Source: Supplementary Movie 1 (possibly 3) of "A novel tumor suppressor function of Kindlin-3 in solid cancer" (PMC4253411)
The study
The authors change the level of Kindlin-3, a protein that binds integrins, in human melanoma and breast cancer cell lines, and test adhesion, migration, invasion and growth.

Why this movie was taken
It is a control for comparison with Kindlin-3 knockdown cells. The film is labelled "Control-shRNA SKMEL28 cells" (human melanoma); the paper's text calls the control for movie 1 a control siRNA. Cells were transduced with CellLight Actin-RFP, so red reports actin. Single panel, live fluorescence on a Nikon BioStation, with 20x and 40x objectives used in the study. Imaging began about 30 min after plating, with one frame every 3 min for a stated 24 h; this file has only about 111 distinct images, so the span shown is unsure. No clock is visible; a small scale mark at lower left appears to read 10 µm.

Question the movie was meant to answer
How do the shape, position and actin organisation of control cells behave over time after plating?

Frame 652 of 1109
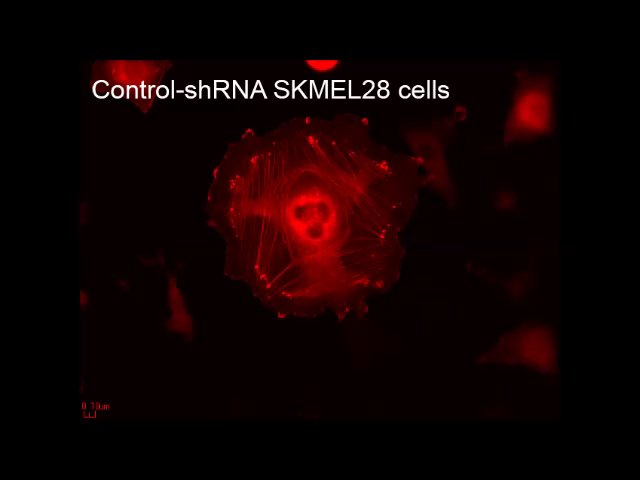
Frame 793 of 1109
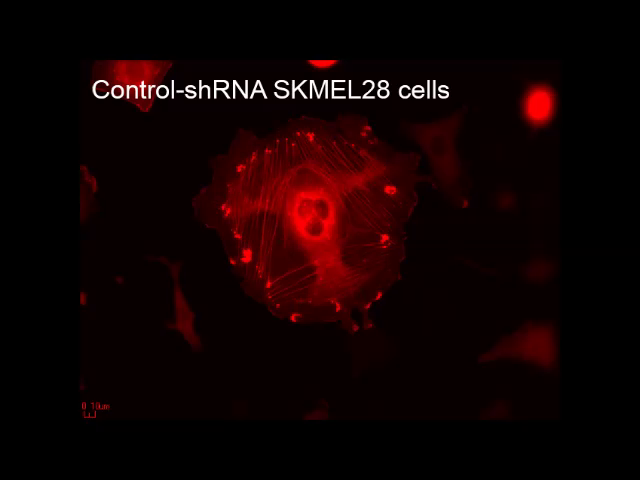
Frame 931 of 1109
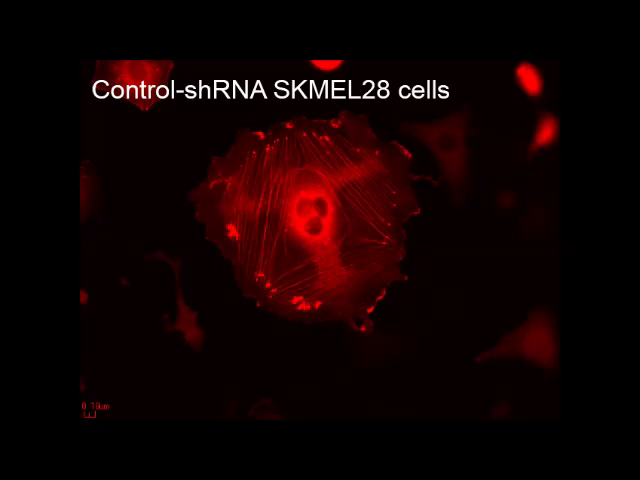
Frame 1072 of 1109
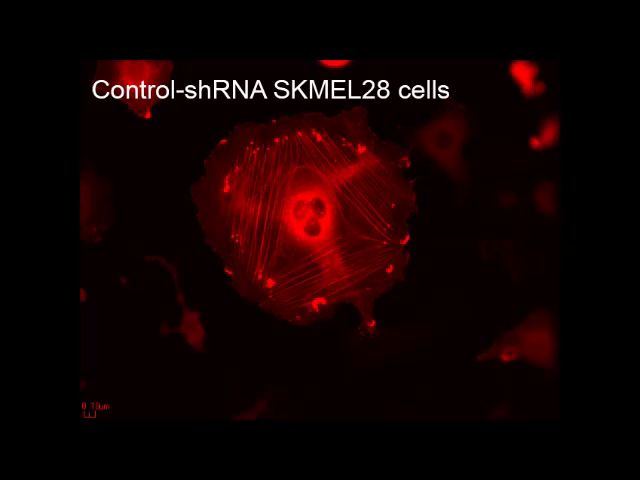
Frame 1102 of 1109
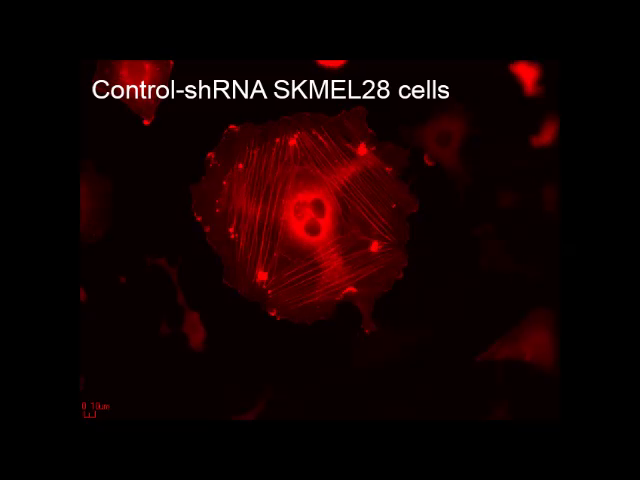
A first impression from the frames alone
Hazy cytoplasmic arms cross the middle of each fibre bundle and match the three nuclear areas. My notes put the haze in wedges between bundles, but the close-ups (about 724-1102) show the reverse. One arm crosses the left bundle, one the upper-right bundle and one the lower bundle, each at a steep angle near mid-length. The corners where bundles converge are clear and dark. Each arm starts near one of the three nuclear areas (upper-left, upper-right, lower), so the cell has an approximate threefold plan. Guess: each nucleus, perhaps with its own centrosome and microtubules, organises a thick cytoplasmic lobe, and contractile fibres form across that lobe's front. That would make the cell behave like three partly independent fronts in one body, which could explain why no single front wins. Alternatives are passive bulging of thick cytoplasm between taut corners, or coincidence in one cell.

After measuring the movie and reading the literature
Three hazy arms cross a cell's fibre bundles
In one large melanoma cell, three hazy arms cross three bundles of actin fibres near their middles; they stand out more after the fibres begin to line up, and their match to three dark, nucleus-like areas is no better than chance could give.

The movie follows one large control melanoma cell whose bright centre holds three dark areas, probably nuclei or lobes of one nucleus. The tests that would settle the cause, a volume dye, 3D imaging, DNA and microtubule markers and many cells, cannot be run on this film.

The basic geometry is real in this one cell. Three of three arms cross a fibre bundle near its middle, at 0.40-0.52 of its length in nine of nine readings, and at 82-90 degrees in 21 of 21 readings from frame 657. At frame 567 the lower arm crosses at only 51 degrees, so the stated range starts slightly early. Two of three corners are dark; the top one is not.

The link to nuclei is not supported. A randomly turned three-arm pattern fits the dark areas as well in 12-29% of cases over the stated range, and no tested frame goes below 8%. Two arms turned by 36-40 degrees while their dark areas moved about 4. The left arm and its area did shift the same way, but that area is poorly located. In the knockdown movie one cell with two dark areas has one arm crossing fibres at 78-89 degrees, pointing 39-87 degrees off the line between the areas.

How the arms arise is mixed. Close to the centre, between frames 360 and 700, the left and lower arms stay nearly steady while two gaps clear, the lower-left from 97 to 53 and the right from 77 to 58. Fibre alignment leads arm contrast in 26 of 27 comparisons, although the lower bundle's alignment is unsteady. This suits cytoplasm thinning between arms as the cell spreads to twice its area. Further out, however, all three arms brighten from frame 200 to 700 while the gaps hardly change. The upper-right arm brightens throughout, the gaps brighten again late, and total signal rises about 1.8-fold. The arms also miss the point of each bundle nearest the centre by 0.05-0.13 of its length. I therefore hold thinning at about even odds, with active extension of lobes the main rival.

The authors print this cell in Figure 4B; the arms can be seen at 8 and 11 h but are not described. The nearest paper opened shows actin order emerging in round cells, with extra nuclei not visibly slowing it. What remains new is a description from one cell: a clear pattern, with its cause untested.

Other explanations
1. Each nucleus or centrosome organises a lobe, and fibres form across its front (first reader). FOR: three arms and three dark areas; upper-right and lower line up late. AGAINST: rotation test never below 8% in 11 frames; two arms turned 36-40 degrees while their areas moved about 4; alignment mostly preceded contrast; the s004 arm is off the nuclear axis. Untested: DNA, centrosomes, microtubules, cells with other nuclear numbers. About 8%.
2. Organelle- or microtubule-rich cytoplasm actively extends as lobes, whatever the nuclear number. FOR: in the outer band all arms brighten while gaps stay; the upper-right arm brightens throughout. AGAINST: inner gaps clear with steady arms; no marker. About 28%.
3. A real local actin mesh joining fibres, or out-of-focus light. FOR: the dye is actin and whole-cell signal rises; widefield, single plane. AGAINST blur alone: arms are narrow, persistent and directional. About 12%.
4. Compression, saturation or drift. AGAINST: unsaturated, smooth over hundreds of file frames, and visible in the printed figure too. About 2%.

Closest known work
Nearest opened: PMC6432717 (passages). Fibroblasts on round islands go from circular to radial to parallel actin; making cells multinucleate did not apparently slow swirling, and nuclear rotation follows actin. Same: order emerging from a round actin pattern, with nuclei not shown to set it. Differs: confined cells, no hazy arms. Left as new: only the description of hazy arms crossing bundle middles, in one cell.
PMC6085392 (opened, passages): polyploid giant breast cancer cells have longer, wider stress fibres and abnormal microtubules. No arm geometry in the passages read.
PMC9120458 (opened, passages): perinuclear ER shields the nucleus from ventral stress fibres. Same: organelles and fibres share space near the nucleus. Differs: migrating fibroblasts, no lobes.
PMC345228 (Lyass 1984, multinucleation and spreading) could not be opened.
Search openings only: PMC11099102 and PMC7349700, aster-controlled areas in dividing multinucleate Dictyostelium.

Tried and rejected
First polar plot mixed the central halo with the arms; replaced by radial bands and by the dark areas' own centroid. Nuclear match tested by rotation and not supported. My own claim that arms are simply left over was tested by radius and failed in the outer band, so I lowered it from 65% to 50%. The claim that arms sit where fibres pass nearest the centre held only roughly. Automatic nuclear detection in s004 was noisy; positions there were partly by eye. The scale-mark crop was blank, so no micrometre values. Ten title-and-abstract searches found no description of the pattern, which is weak evidence of absence.

